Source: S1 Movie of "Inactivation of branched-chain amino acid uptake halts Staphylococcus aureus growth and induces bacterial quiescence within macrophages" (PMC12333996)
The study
The authors infect primary human monocyte-derived macrophages with S. aureus wild type (strain JE2) or mutants in uptake or synthesis of branched-chain amino acids, and follow the bacteria and host cells. brnQ1 encodes a transporter for these amino acids.

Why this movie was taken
It compares live infections with the two strains. Left panel: JE2 wild type; right panel: JE2 brnQ1 mutant (labelled "JE2 brnQ"). Bacteria express mRFP (red). Green is CellEvent Caspase-3/7 reagent, added 5 h post-infection, which reports effector caspase activation, used as a sign of host cell death. The grey image appears to be transmitted light. Infection was at 5 bacteria per macrophage; extracellular bacteria were removed with a short lysostaphin pulse, and no antibiotic was present during confocal imaging. Printed clock: 5.45 to 19.44 hpi (hours post-infection; decimal or h.min format is unclear). The 169 frames imply about 5 min per frame, although the methods state 30 min. Scale bar 100 µm.

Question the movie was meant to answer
How do the bacteria and the macrophages behave over time with each strain, and does caspase signal appear, when and in which cells?

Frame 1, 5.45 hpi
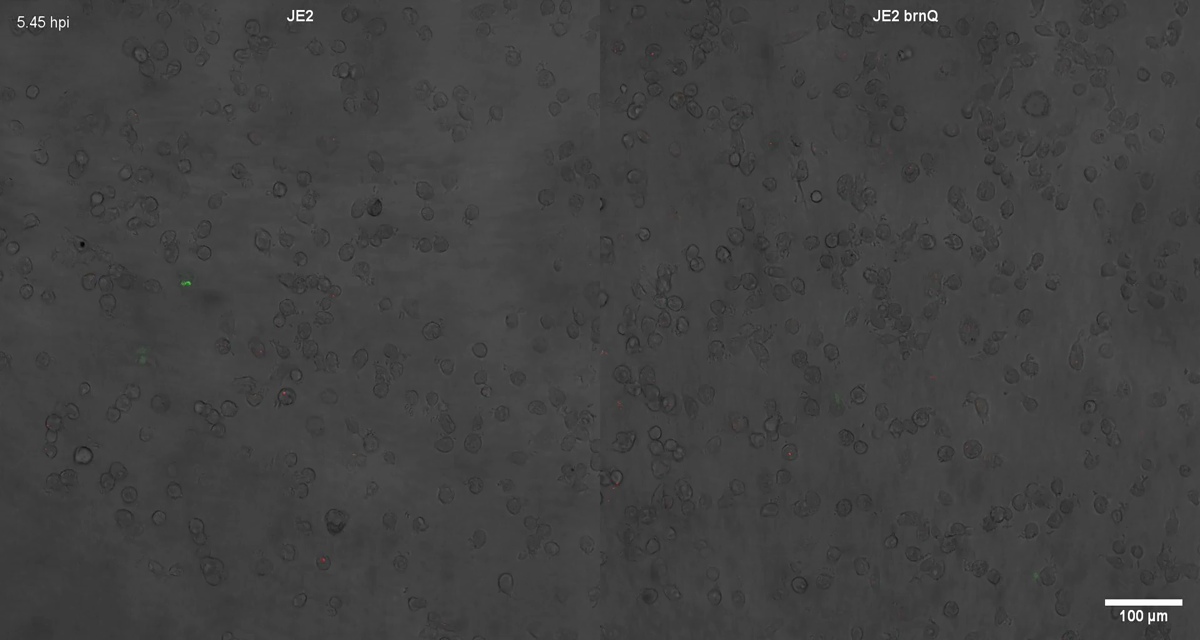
Human macrophages engulf S. aureus into phagosomes that mature into acidic, degradative phagolysosomes. In other work, some bacteria survive there, replicate and eventually kill the host cell, escaping into the medium. Growth needs leucine, isoleucine and valine for protein synthesis; isoleucine and valine also supply precursors of membrane branched-chain fatty acids. S. aureus can make these amino acids but tends to repress that pathway, and BrnQ1 is a main importer of all three (PMC5794164), so import may decide whether a phagocytosed bacterium can multiply. Comparing wild type with brnQ1 tests this. Because lysostaphin removed extracellular bacteria and no antibiotic is present now, any bacteria that escape could also grow outside.

At 5.45 hpi the infection is still confined and sparse. Most macrophages in both panels have intact outlines, many of them rounded and some with short processes. A few wild-type carriers hold one or two small mRFP foci within their outlines, probably surviving bacteria or small clusters in phagosomes. Mutant foci are mostly dimmer but at least as numerous, so the mutant was clearly taken up. Caspase-3/7 signal is limited to a couple of spots in each panel, fainter on the mutant side. None coincides with visible mRFP, though one mutant-panel spot lies against a rounded macrophage. They are probably dying cells or debris, giving a low baseline of death.

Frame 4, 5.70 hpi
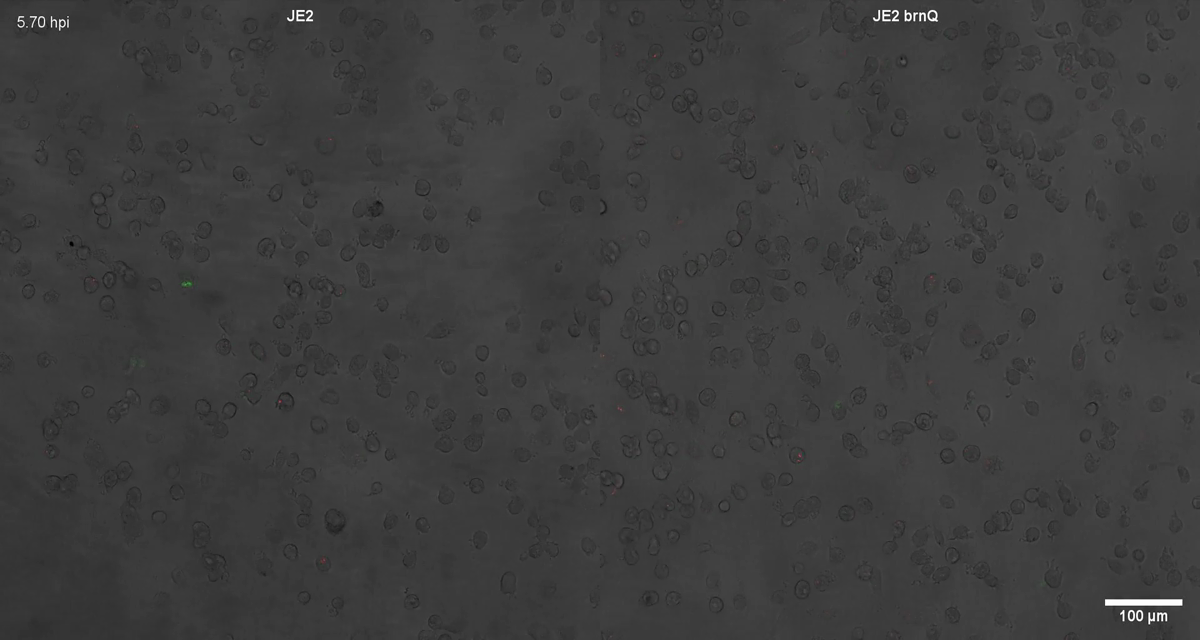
Both strains remain inside a small minority of macrophages, and neither shows clear growth yet. The clock advances in steps of about 0.08, so it reads decimal hours and only 15 minutes have passed. Even in rich medium, S. aureus needs roughly 25-30 minutes to double.

In the wild-type close-up, the single mRFP focus becomes a small group of spots within the same intact cell. A brnQ1-mutant-infected macrophage likewise goes from a pinpoint to a brighter, irregular cluster. Because these foci shift and vary in brightness from frame to frame, the bacteria are more likely being carried in moving phagosomes, or in and out of focus, than dividing.

The macrophages stay active, shifting position and reshaping their edges. Caspase-3/7 signal remains at the same few spots, and the infected cells that can be followed lack it, so bacterial carriage has not yet triggered detectable effector caspase activity in them.

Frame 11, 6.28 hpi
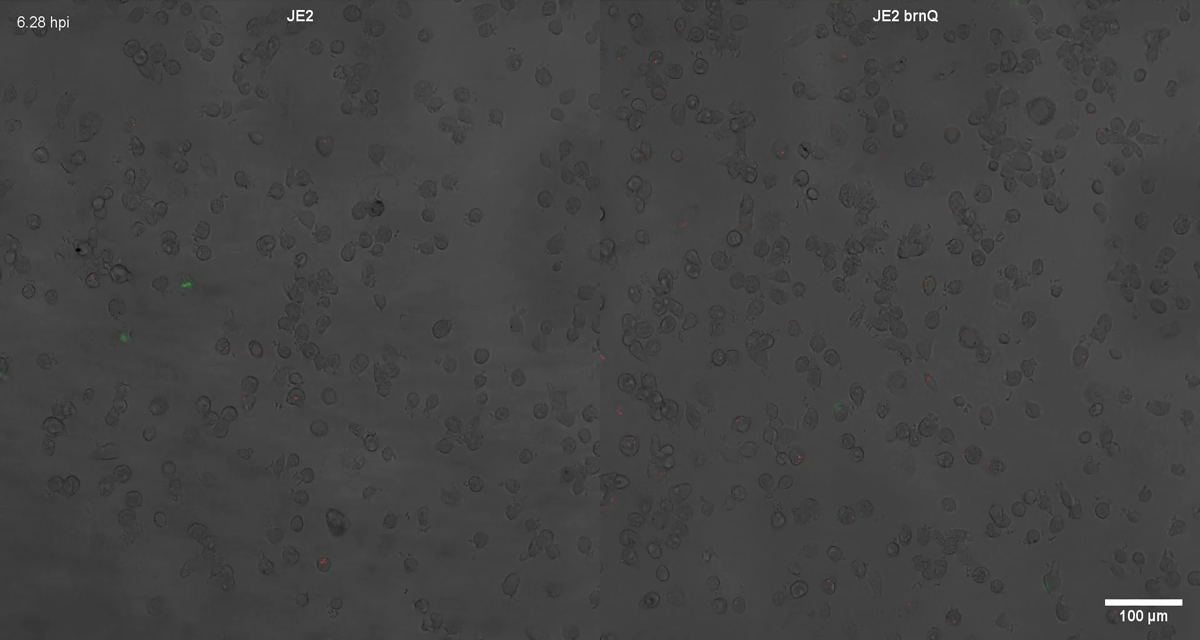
In both strains the bacteria persist inside living macrophages, but neither visibly expands over these 35 minutes. In the wild-type close-up, the same macrophage keeps its outline and a similar small cluster of mRFP spots. That is about the time for one doubling in rich medium, so these bacteria are probably growing slowly, still adapting to the phagosome, or being killed about as fast as they divide. One doubling could also be hidden by changes in focus.

Several brnQ1-mutant-infected macrophages also keep weak foci, some fading in and out as the cells move. One carrier becomes more spindle-shaped with its focus still inside, so it can still remodel its cytoskeleton. No difference between strains is evident yet.

Caspase-3/7 signal does not spread. One weak wild-type-panel spot drifts tens of micrometres, consistent with debris or a carried fragment. A mutant-panel spot keeps overlapping the edge of one rounded macrophage, so it may belong to that cell or to a fragment it is engulfing; no mRFP is evident there.

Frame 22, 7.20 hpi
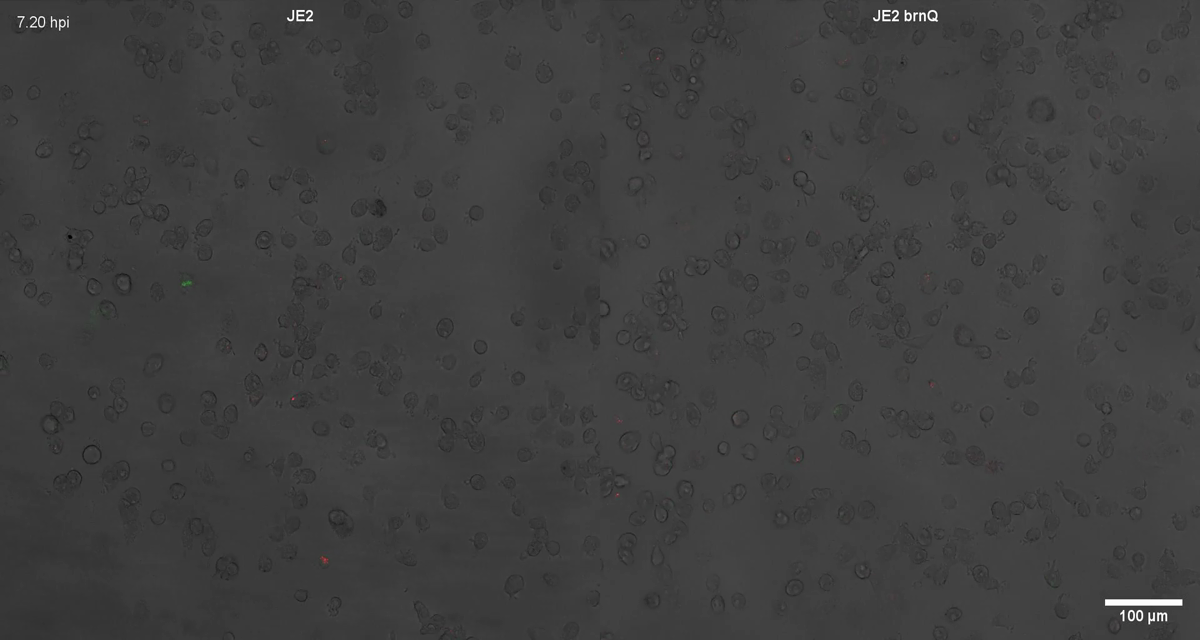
The wild-type bacteria in the followed macrophage are now multiplying: over 55 minutes their mRFP cluster roughly doubles in area and its summed signal rises about 2.5-fold, as if doubling every 40 minutes or so. The rise is steadier than the earlier flicker, although focus may contribute. The host stays in place and its outline narrows from about 18 to 13 µm while remaining visible beneath the cluster. Several uninfected neighbours also look fainter, so focus has shifted a little, but shrinkage would fit a cell that is starting to fail. No caspase-3/7 signal accompanies it, so death or escape cannot be claimed.

The brnQ1 mutant persists as small foci in several macrophages, including a rounded carrier and a slender one, without comparable sustained expansion. One wild-type cluster cannot establish a strain difference.

Caspase-3/7 signal still does not spread. The faint mutant-panel signal stays with the same rounded macrophage while its neighbours move, so it is probably on or in that cell. The cell's outline is intact, so engulfed debris from another dying cell is as likely as its own caspase activation.

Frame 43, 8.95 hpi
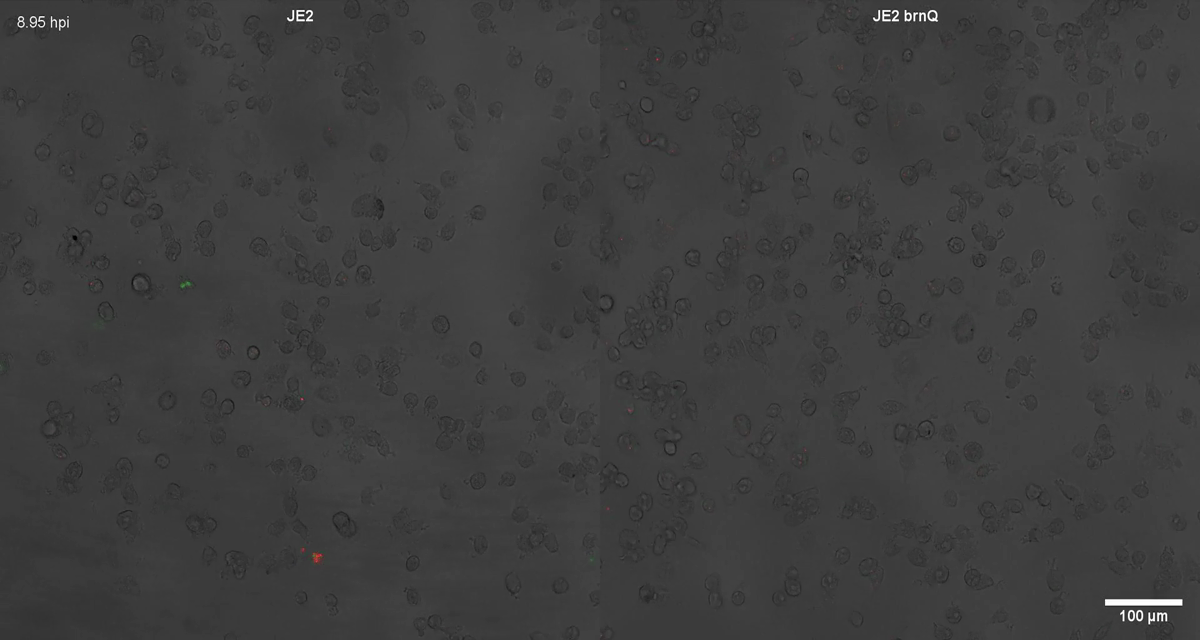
The wild-type bacteria outgrow their shrunken host, which now appears to die. Their mRFP keeps doubling about every 40 minutes until 8.2 hpi. At 8.45 hpi the compact cluster loosens, the host outline soon cannot be made out, and CellEvent signal appears; it peaks at about 8.5-8.6 and remains as a small, fixed patch at 8.95. Visible growth therefore precedes detectable caspase activity here, so bacterial load, toxins or phagosomal damage may be triggering death. The decline could reflect leakage from a lysing cell or a focus change.

A neighbouring macrophage stretches toward the dying cell and touches it at 8.45-8.53 hpi, then rounds up beside it. By 8.70 a small piece of mRFP lies between them, about 20 µm from the main cluster. The neighbour probably pulled it away while trying to engulf the dying cell, although the piece could simply have been released; it sits beside that macrophage rather than clearly inside. Another wild-type carrier shows only a faint focus, so outgrowth is not uniform.

The brnQ1-mutant foci stay weak and intermittent, about as numerous as before, and none expands comparably. This fits restricted growth or killing, but one wild-type outgrowth is thin evidence. The older caspase spot in the wild-type panel barely moves.

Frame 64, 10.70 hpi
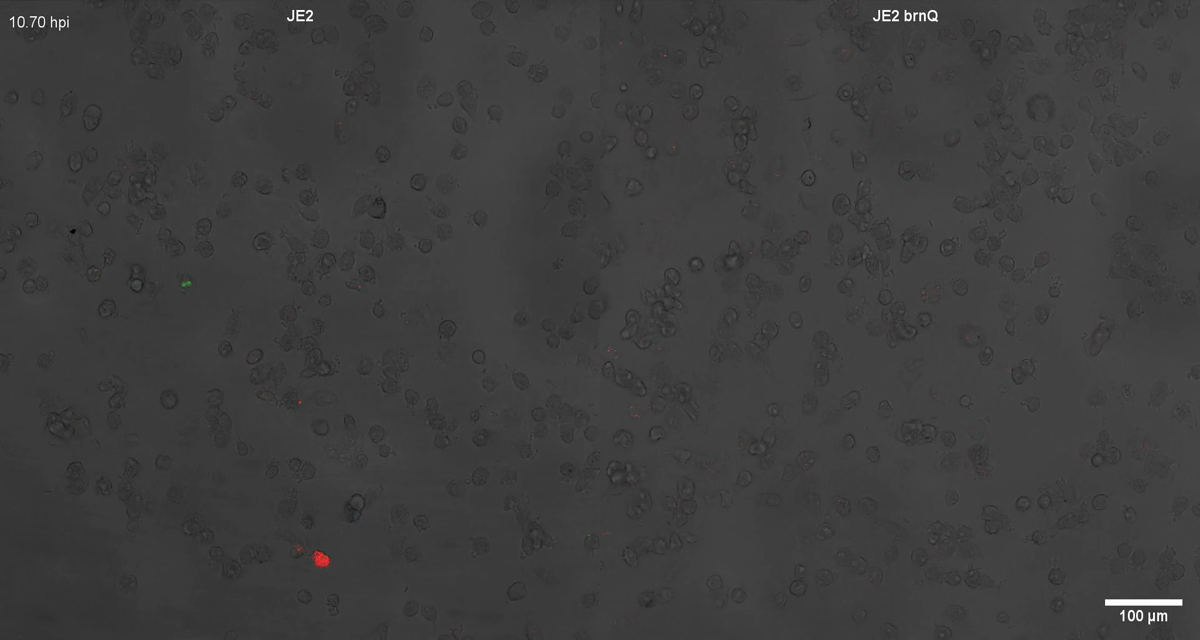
The wild-type bacteria pause and then resume growth in what remains of their dying host. Their mRFP hardly rises from about 8.3 to 9.5 hpi, then again doubles about every 40 minutes, reaching a dense mass roughly 25 µm across by 10.70. The pause begins as host caspases activate, so the bacteria may be adjusting from a phagosome to a dead cell's contents or to medium, although loosening out of focus could hide some growth. The later growth implies ample nutrients, probably including branched-chain amino acids. The smooth, rounded boundary suggests that a host membrane or remnant still holds them, unless the bacteria simply stick together.

The CellEvent patch stays fixed as it fades until about 9.4 hpi, then is lost under the bright mRFP. About an hour of signal in one place supports real caspase activation in the host, with later leakage or masking.

The detached mRFP piece stays beside the macrophage that touched the dying host. That cell spreads, then rounds into a small body by about 10.2 hpi, and from 10.5 another macrophage reaches the piece, which becomes more diffuse and may be being taken up.

Another wild-type-infected macrophage keeps moving with one small focus that does not expand, so permissiveness varies between cells. The brnQ1-mutant foci remain faint and scattered, with no outgrowth or new caspase signal.

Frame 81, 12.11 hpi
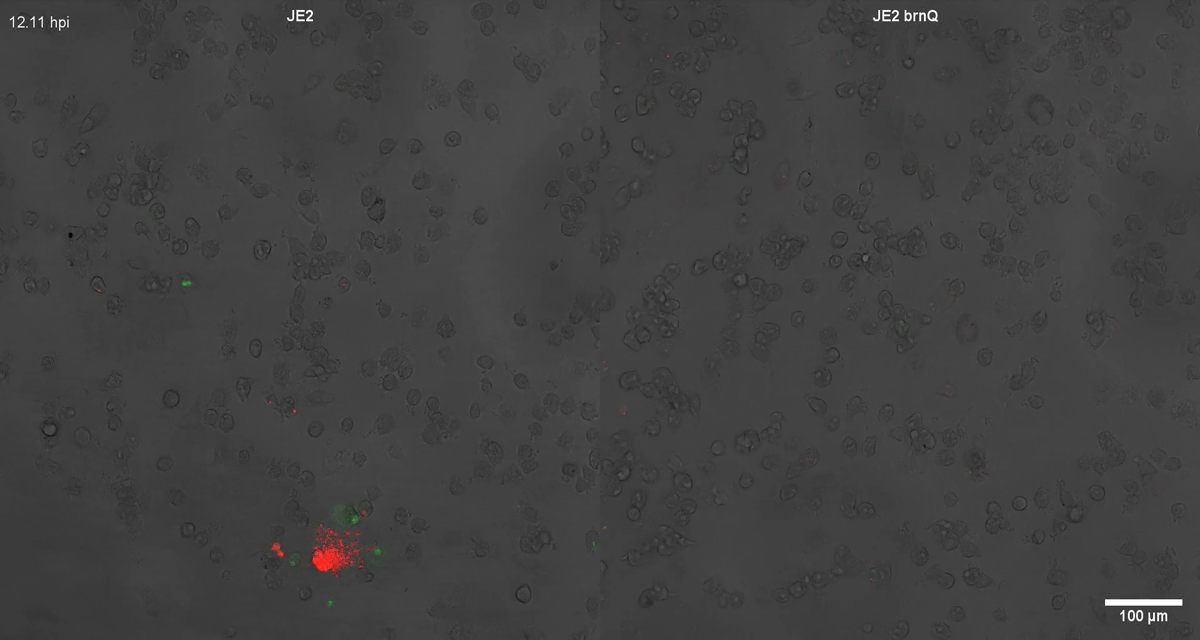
The wild-type bacteria break out of their compact space, and macrophages around them begin to die. The packed mRFP mass holds its boundary until about 11.3 hpi. By 11.37 loose bacteria spill from one side, and by 12.11 they spread over about 70 µm while the core persists. The remnant that held them has probably ruptured, and with no antibiotic present the bacteria can keep growing outside.

Caspase-3/7 signal appears by 11.20 in one neighbour about 65 µm from the core, and faintly in a large vacuolated macrophage, before visible spilling. In the first cell, a bright nuclear spot with a diffuse halo forms within minutes and shrinks to a small spot by 11.70, as if its membrane leaks. Most dying cells show little or no mRFP, so secreted leukocidins or other toxins, perhaps leaking before rupture, may be killing bystanders; unseen intracellular bacteria could also contribute.

The rounded neighbour that had touched the dying host becomes caspase-positive by about 11.9 hpi. The mRFP piece beside it condenses into bright clumps against other macrophages that have moved in, consistent with growth there or uptake of released bacteria. A distant wild-type carrier keeps moving with one small, caspase-negative focus. The brnQ1 mutant shows no comparable outgrowth or cluster of deaths.

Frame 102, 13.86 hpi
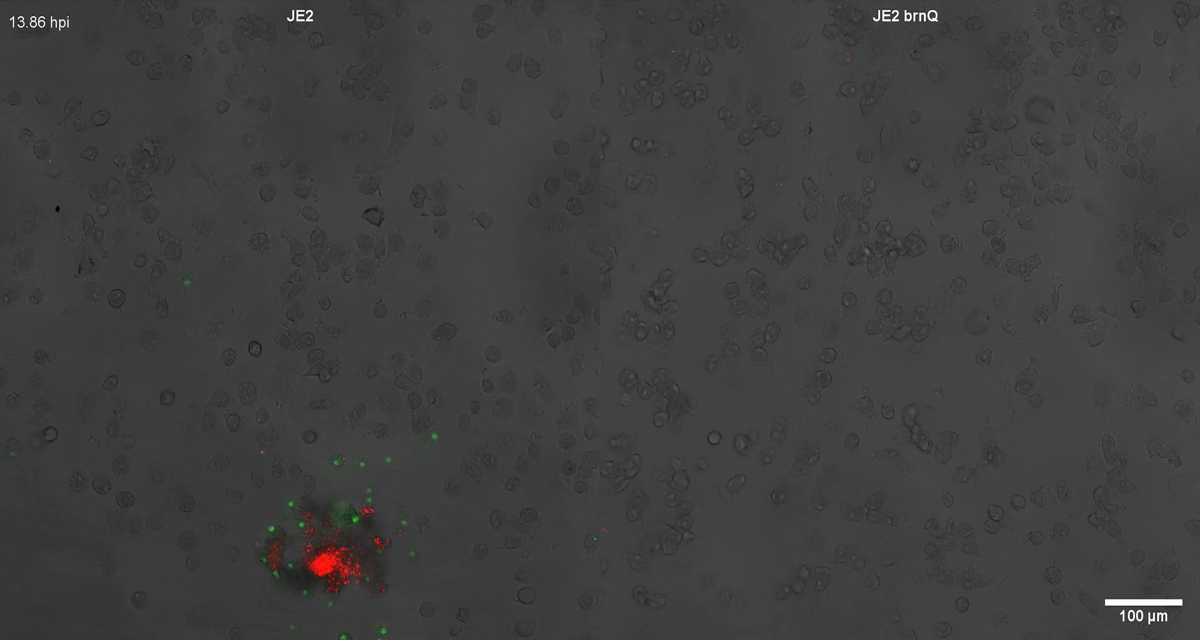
The escaped wild-type bacteria establish a growing extracellular focus, and macrophage death radiates from it. The mRFP core persists, while the loose bacteria gather into patches and the satellite clumps on either side enlarge. Macrophages that had gathered against one satellite become caspase-positive in turn between about 12.6 and 13.5 hpi, so contact with, or uptake of, released bacteria does not contain them. From about 13 hpi a dark haze spreads around the core, later extending beyond the mRFP signal; it is probably dense growth scattering light above the focal plane, perhaps with cell debris.

Caspase-3/7-positive cells rise from a handful to about two dozen, first close by, then roughly 200 µm away. Most are compact, nucleus-like spots without visible mRFP. This outward order strengthens the case for diffusing toxins killing bystanders, although nutrient loss or undetected bacteria could contribute. Two distant cells light up brightly, then dim within about 20 minutes while staying in place, probably as their membranes leak.

A distant wild-type carrier still holds a small, caspase-negative focus. The brnQ1-mutant panel shows no comparable outgrowth or death wave, but the contrast still rests on one wild-type focus.

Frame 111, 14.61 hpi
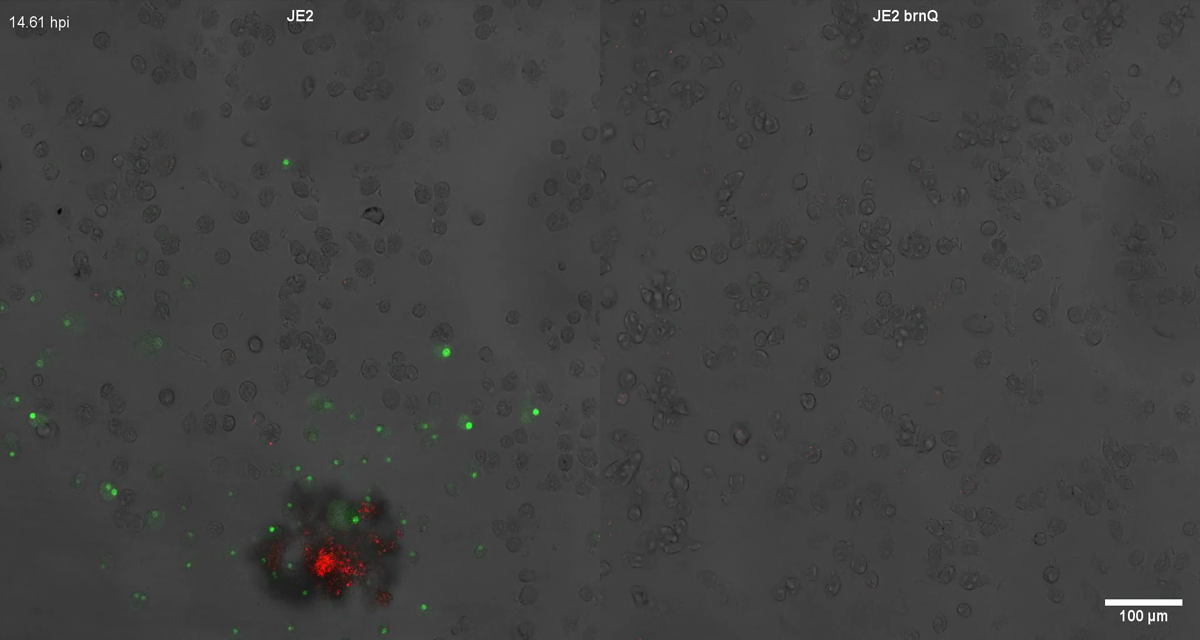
Macrophage death now accelerates far beyond the wild-type bacterial focus. Caspase-3/7-positive cells change little until about 14.2 hpi, then rise to roughly fifty by 14.61, some 300-500 µm away. Most lack visible mRFP, which still fits leukocidins or other secreted toxins killing bystanders. But the front is uneven: a distant group near the panel's outer edge lights up while many nearer macrophages stay negative and intact. Cells may differ in toxin sensitivity, or a second bacterial focus may lie outside the field. Some newly positive cells glow faintly throughout, others as bright nuclear spots, probably different stages of activation and lysis.

The dark haze widens to about 190 µm, consistent with continued extracellular growth. The mRFP core becomes dimmer and more granular, perhaps because it disperses, dense growth overhead blocks its light, or oxygen shortage slows mRFP maturation; bacterial killing seems less likely.

A small wild-type focus outside the haze remains caspase-negative. The brnQ1-mutant panel keeps only faint foci, with no outgrowth or death wave.

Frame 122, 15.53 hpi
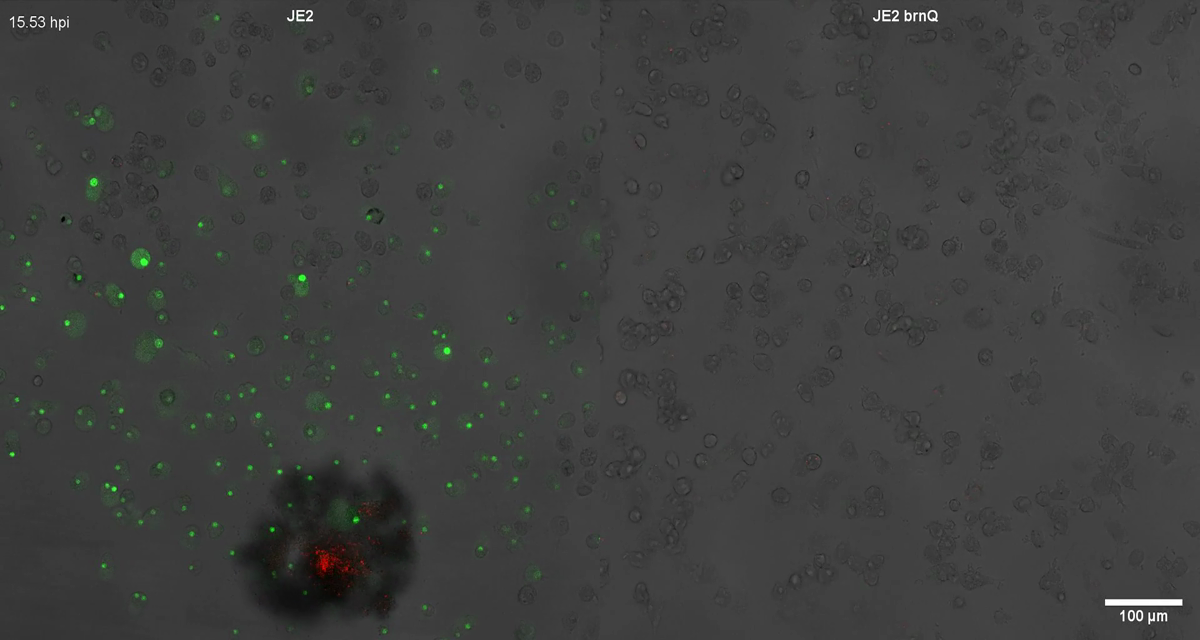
Most of the macrophages that were spared at 14.61 hpi now die, so the wild-type death wave fills its gaps. Caspase-3/7-positive cells more than triple to well over 150. The distance at which about half the cells are positive moves from roughly 150-200 to 400-450 µm in 55 minutes, with scattered positive cells beyond 600 µm. This suggests the earlier negative cells were mostly delayed rather than resistant. The front's pace may reflect toxin building up to a lethal dose as the bacteria multiply. It is uneven: between about 200 and 350 µm from the focus, cells toward the panel's outer edge turn positive about half an hour before cells elsewhere.

As many cells turn positive, their outlines fade to ghosts around small nuclear spots, and some bright cells balloon. This looks more like membrane lysis than classical apoptosis, so caspase activation may accompany pore damage rather than cause death.

The haze widens to about 230 µm while mRFP inside it dims, favouring overlying growth or oxygen shortage. The macrophage carrying the small separate mRFP focus becomes caspase-positive at 14.78 hpi, like its uninfected neighbours. Its focus comes away undivided and travels about 70 µm to the haze by 15.20, then is lost from view; it may be drifting free or carried by an unseen cell. Macrophages with the brnQ1 mutant remain intact and caspase-negative.

